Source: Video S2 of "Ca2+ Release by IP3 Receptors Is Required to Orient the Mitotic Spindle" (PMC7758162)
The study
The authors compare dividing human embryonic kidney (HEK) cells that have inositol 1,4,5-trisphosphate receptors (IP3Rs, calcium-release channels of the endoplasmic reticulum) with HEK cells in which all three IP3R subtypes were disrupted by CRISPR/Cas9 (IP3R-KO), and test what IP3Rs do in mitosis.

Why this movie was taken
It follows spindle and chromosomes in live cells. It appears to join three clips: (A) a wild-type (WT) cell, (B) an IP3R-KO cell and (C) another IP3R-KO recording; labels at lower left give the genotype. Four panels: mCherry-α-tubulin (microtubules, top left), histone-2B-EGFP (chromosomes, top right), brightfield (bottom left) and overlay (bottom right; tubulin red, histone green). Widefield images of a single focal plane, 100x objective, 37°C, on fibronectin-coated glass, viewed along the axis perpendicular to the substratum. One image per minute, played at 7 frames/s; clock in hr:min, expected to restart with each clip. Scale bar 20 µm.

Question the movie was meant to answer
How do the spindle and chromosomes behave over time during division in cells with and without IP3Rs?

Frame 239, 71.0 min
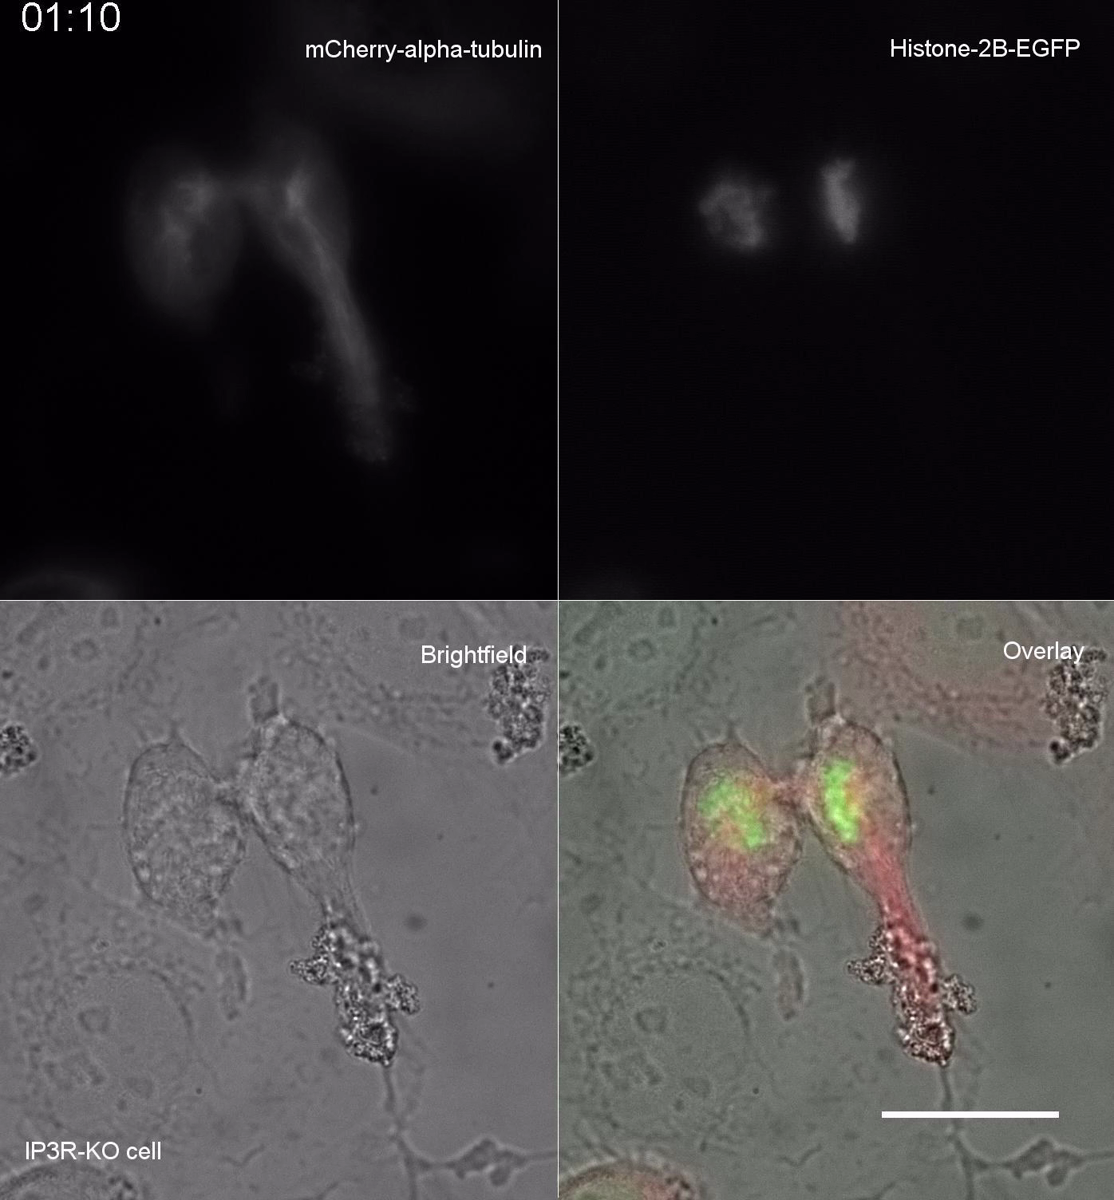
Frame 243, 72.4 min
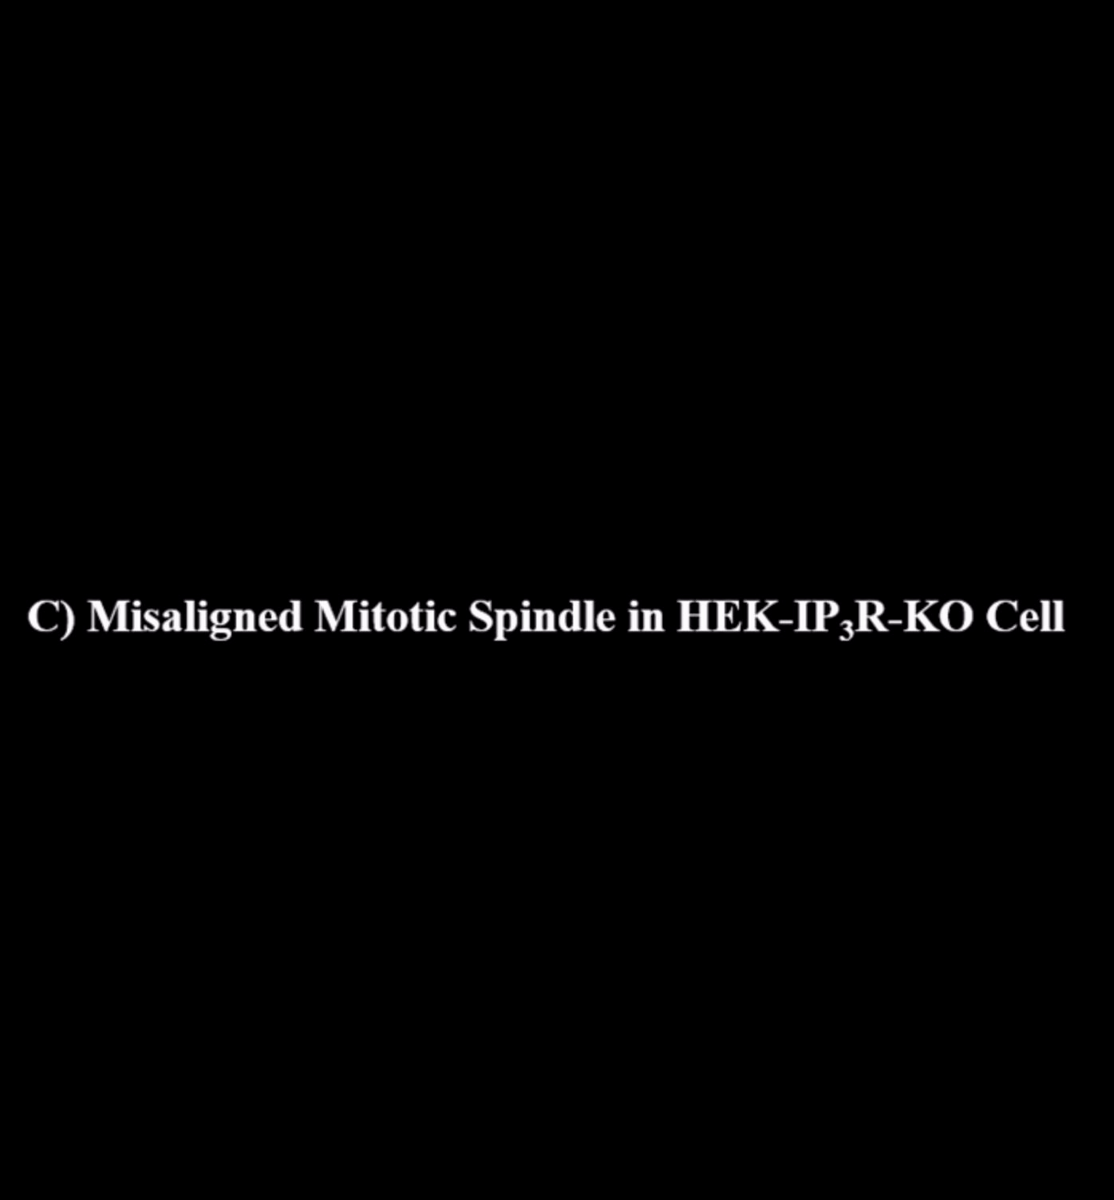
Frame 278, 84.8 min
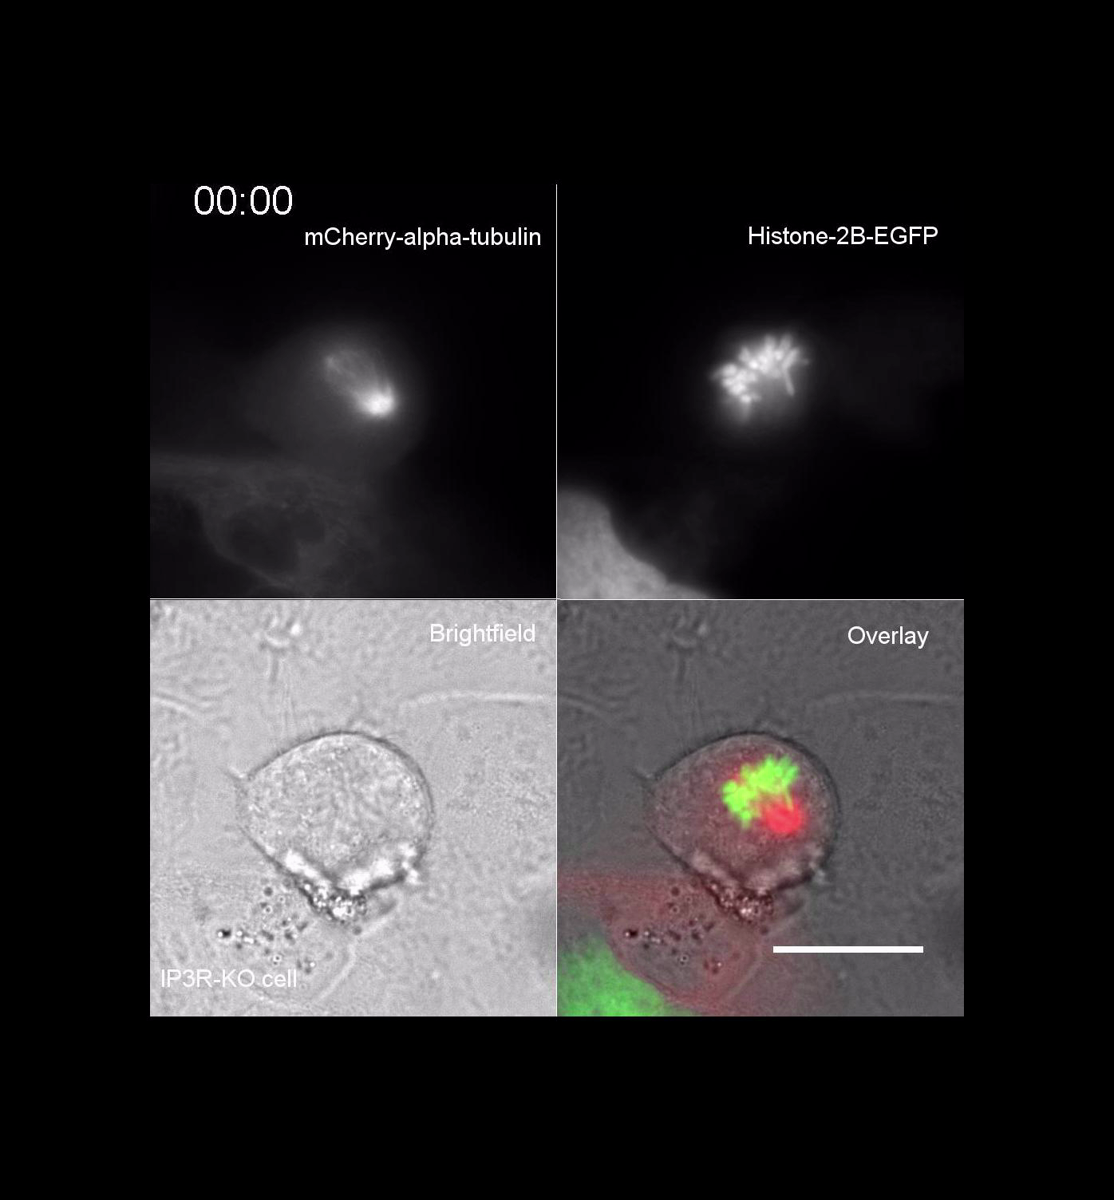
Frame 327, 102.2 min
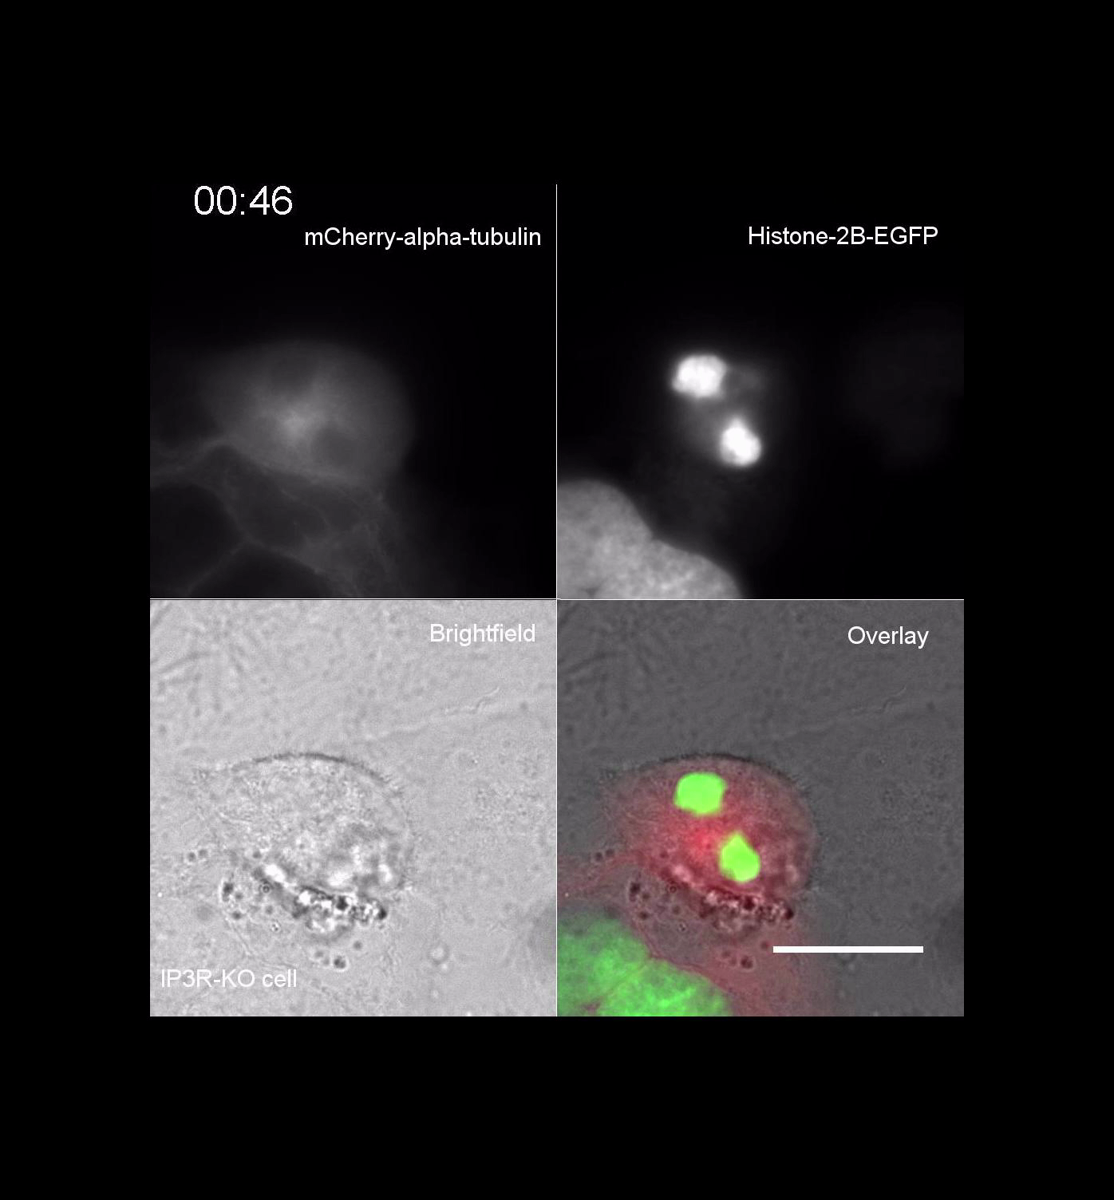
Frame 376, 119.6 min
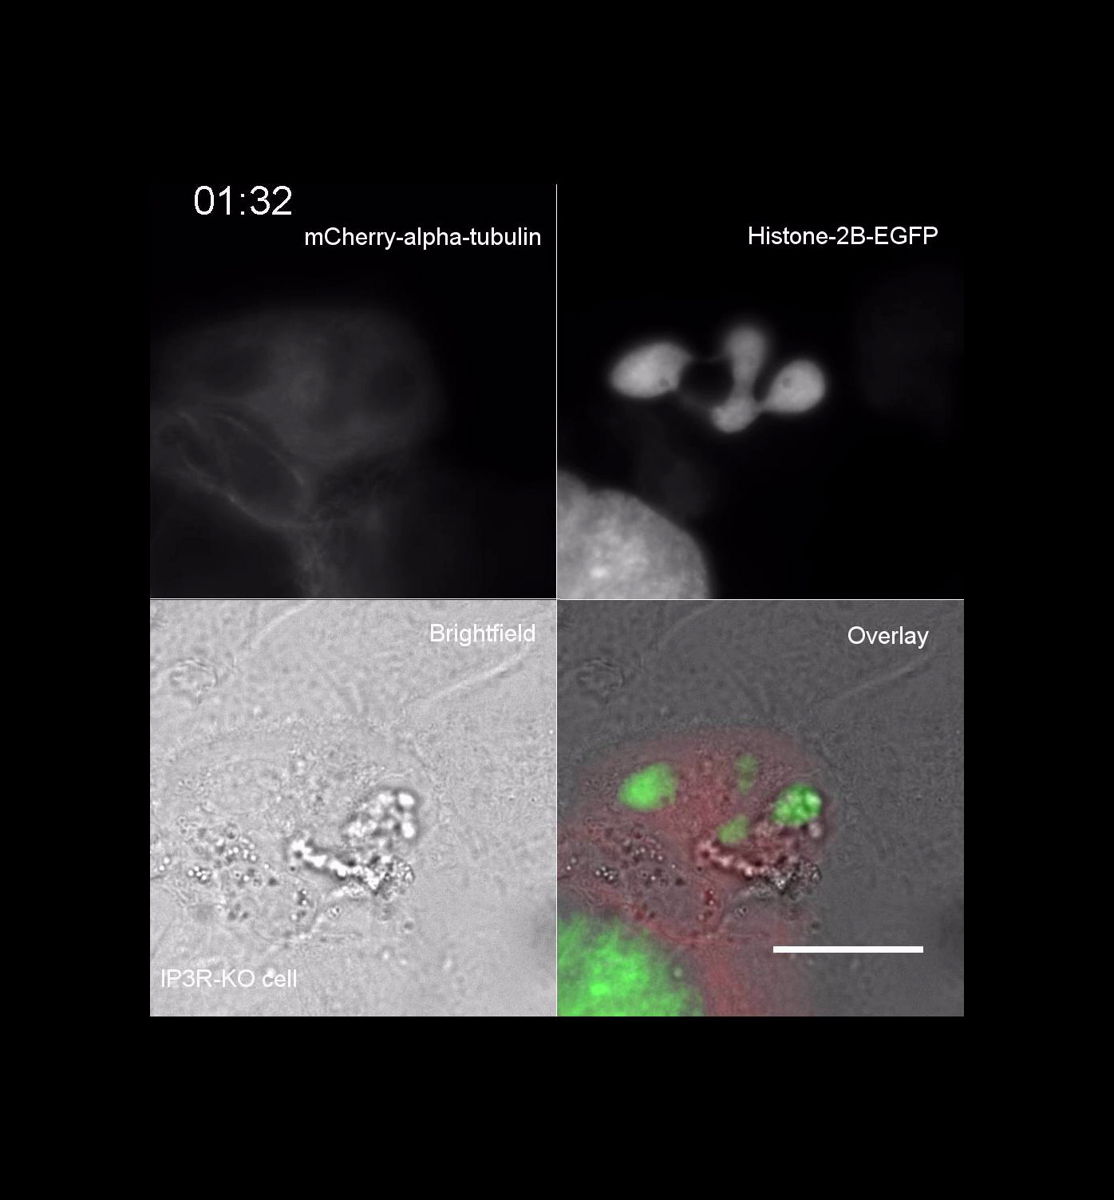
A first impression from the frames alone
This cell may have left mitosis without a bipolar anaphase. Frames: a round chromosome patch surrounds one tubulin focus at 00:23, bends around it by 00:34 and opens into lobes by 00:44. Tubulin stays in one aster-like focus, no sister chromatid set comes into focus and no furrow crosses the outline. The notes weigh a vertical anaphase with a hidden daughter against failed cytokinesis. A third reading is that the spindle became functionally monopolar, its faint second pole having collapsed or detached, and the cell left mitosis with all its chromatin around one pole. Established knowledge: chromosomes around a single pole can form crescent or ring nuclei on exit. The early faint second end argues against a spindle monopolar from the start. The small summed nuclear area argues against a full chromosome complement, but area is a poor measure of DNA. If true, loss of IP3Rs could affect bipolarity late in mitosis, not only orientation.

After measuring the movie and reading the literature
A dividing cell that kept its chromosomes together
One of one recorded cells of this kind, lacking IP3 receptors, left mitosis without splitting in two and kept most or all of its chromosome signal as four linked nuclei, but the movie cannot show whether its spindle truly lost a pole or only had one out of focus.

First, what cannot be settled. Whether the second pole was lost needs z-stacks or a centrosome marker, and whether sisters separated needs a separase sensor or kinetochore marker. Neither exists here, and the event is one cell: 1 of 2 KO cells and 0 of 1 WT cell in this movie.

The event itself is real. The cell starts with an oblique spindle whose second end is dim but visible (frames 278-288); from about 290 only one tubulin focus is seen. A chromosome rosette compacts at 307, curls into a C facing that focus by 309-314, splits into two lobes at 315-316, and ends as four linked bodies. No furrow crosses the cell; it flattens.

The first reader's H2B test could be run. At four thresholds the signal after exit is 0.99-1.15 of that before, against 0.52-0.89 for single WT daughters, while a neighbouring nucleus stays steady. A lost half-set is therefore unlikely. One number runs against full retention: the WT total rises by about 40% at exit and this cell's by at most 15%, so relative to WT about 0.7-0.8 is kept. The WT clip is crowded and this figure is rough.

The total cannot tell monopolar exit from two sister sets left in one cell. WT sets are 7.6 um apart when first resolved and 10.3 um three frames later. A set 10 um out of focus should cut thresholded signal to 0.53-0.72 in a simple simulation; the lowest seen is 0.86. A normally elongated vertical anaphase is thus unlikely, but sets within about 5-6 um are not excluded. Several measurements favour that rival: the in-focus fraction falls from 0.56 to about 0.5, chromatin arrives from another height after 325, the lobes are near equal, and clip B shows one pole and then divides normally.

I put undivided exit around one aster at about 45%, the authors' bipolar division with failed cytokinesis at 33%, and a multipolar spindle at 15%.

The paper already presents this clip as a pole leaving focus, then nuclear division without cytokinesis, and counts multinucleate and multipolar cells. Figures 1-4 do not follow exit. What is added is the chromatin measurement and the caution that nuclear division is assumed, not shown. Collapse to one pole and exit without segregation are known after Eg5 or checkpoint inhibition. No cause, and no role of IP3Rs in bipolarity, is shown.

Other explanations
(1) The authors' reading: tilted bipolar spindle, one pole out of focus, nuclear division, then failed cytokinesis. About 33%. For: second end early; H2B total equally compatible; focus-fraction dip; equal lobes and a near-equal pairing of final bodies (chosen afterwards); clip B. Against: no midzone or furrow, no fast separation, no halving of focused H2B, so it needs a separation of about 5-6 um or less.
(2) Multipolar spindle with other poles out of plane, failed cytokinesis. About 15%. For: four bodies; multipolar spindles in about 21% of KO against 7% of WT cells (Fig. S1H). Against: one aster, and lobes do not move to visible poles.
(3) Hidden or expelled daughter, as in Video S1. About 5%. For: the WT-relative total of 0.7-0.8 allows some loss. Against: that is more than one WT daughter's share (about half), and raw ratios exceed all single-daughter values.
(4) Display or bleaching artefact. About 2%. Against: steady neighbour nucleus, four thresholds agree on retention.

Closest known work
Nearest: PMC7758162 (opened), the same cell. Same: one pole no longer in view, no cytokinesis, multinucleation. Left as new: the H2B measurement that the chromatin stays in one cell, and the untested suggestion that chromosomes were not segregated.
PMC9393730 (opened passages): Eg5 inhibition at metaphase collapses 78% of RPE-1 spindles to monoastral. Differs: drug-induced, no IP3R link.
PMC4506520 (opened passages): Eg5 loss with checkpoint loss gives exit without cytokinesis and polyploidy. Differs: cause.
PMC13672370 (opened passages): drug-induced mitotic slippage gives tetraploid cells with deformed nuclei. Differs: cause.
PMC4300151 (opened passages): Drosophila accessory-gland cells binucleate with vertical spindles under Mud/NuMA control. Differs: karyokinesis is normal.
Kittler et al. 2004 (cited by the source, not opened): IP3R1 siRNA and abnormal cytokinesis.

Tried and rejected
Clip B integrated H2B as a second control: flickers 2-3 fold between neighbouring frames (0.39-1.78M), unusable; its within-frame focus fraction (0.47-0.67) is too variable to decide. Thresholded H2B as a detector of a near second set: simulation shows it is insensitive below about 5 um. Two lobes as horizontal sister sets: not favoured because separation is slow, the tubulin bundle lies across the lobe axis and the bar splits across its short dimension, though equal lobe intensity fits. Summed nuclear area was not used as a measure of DNA.

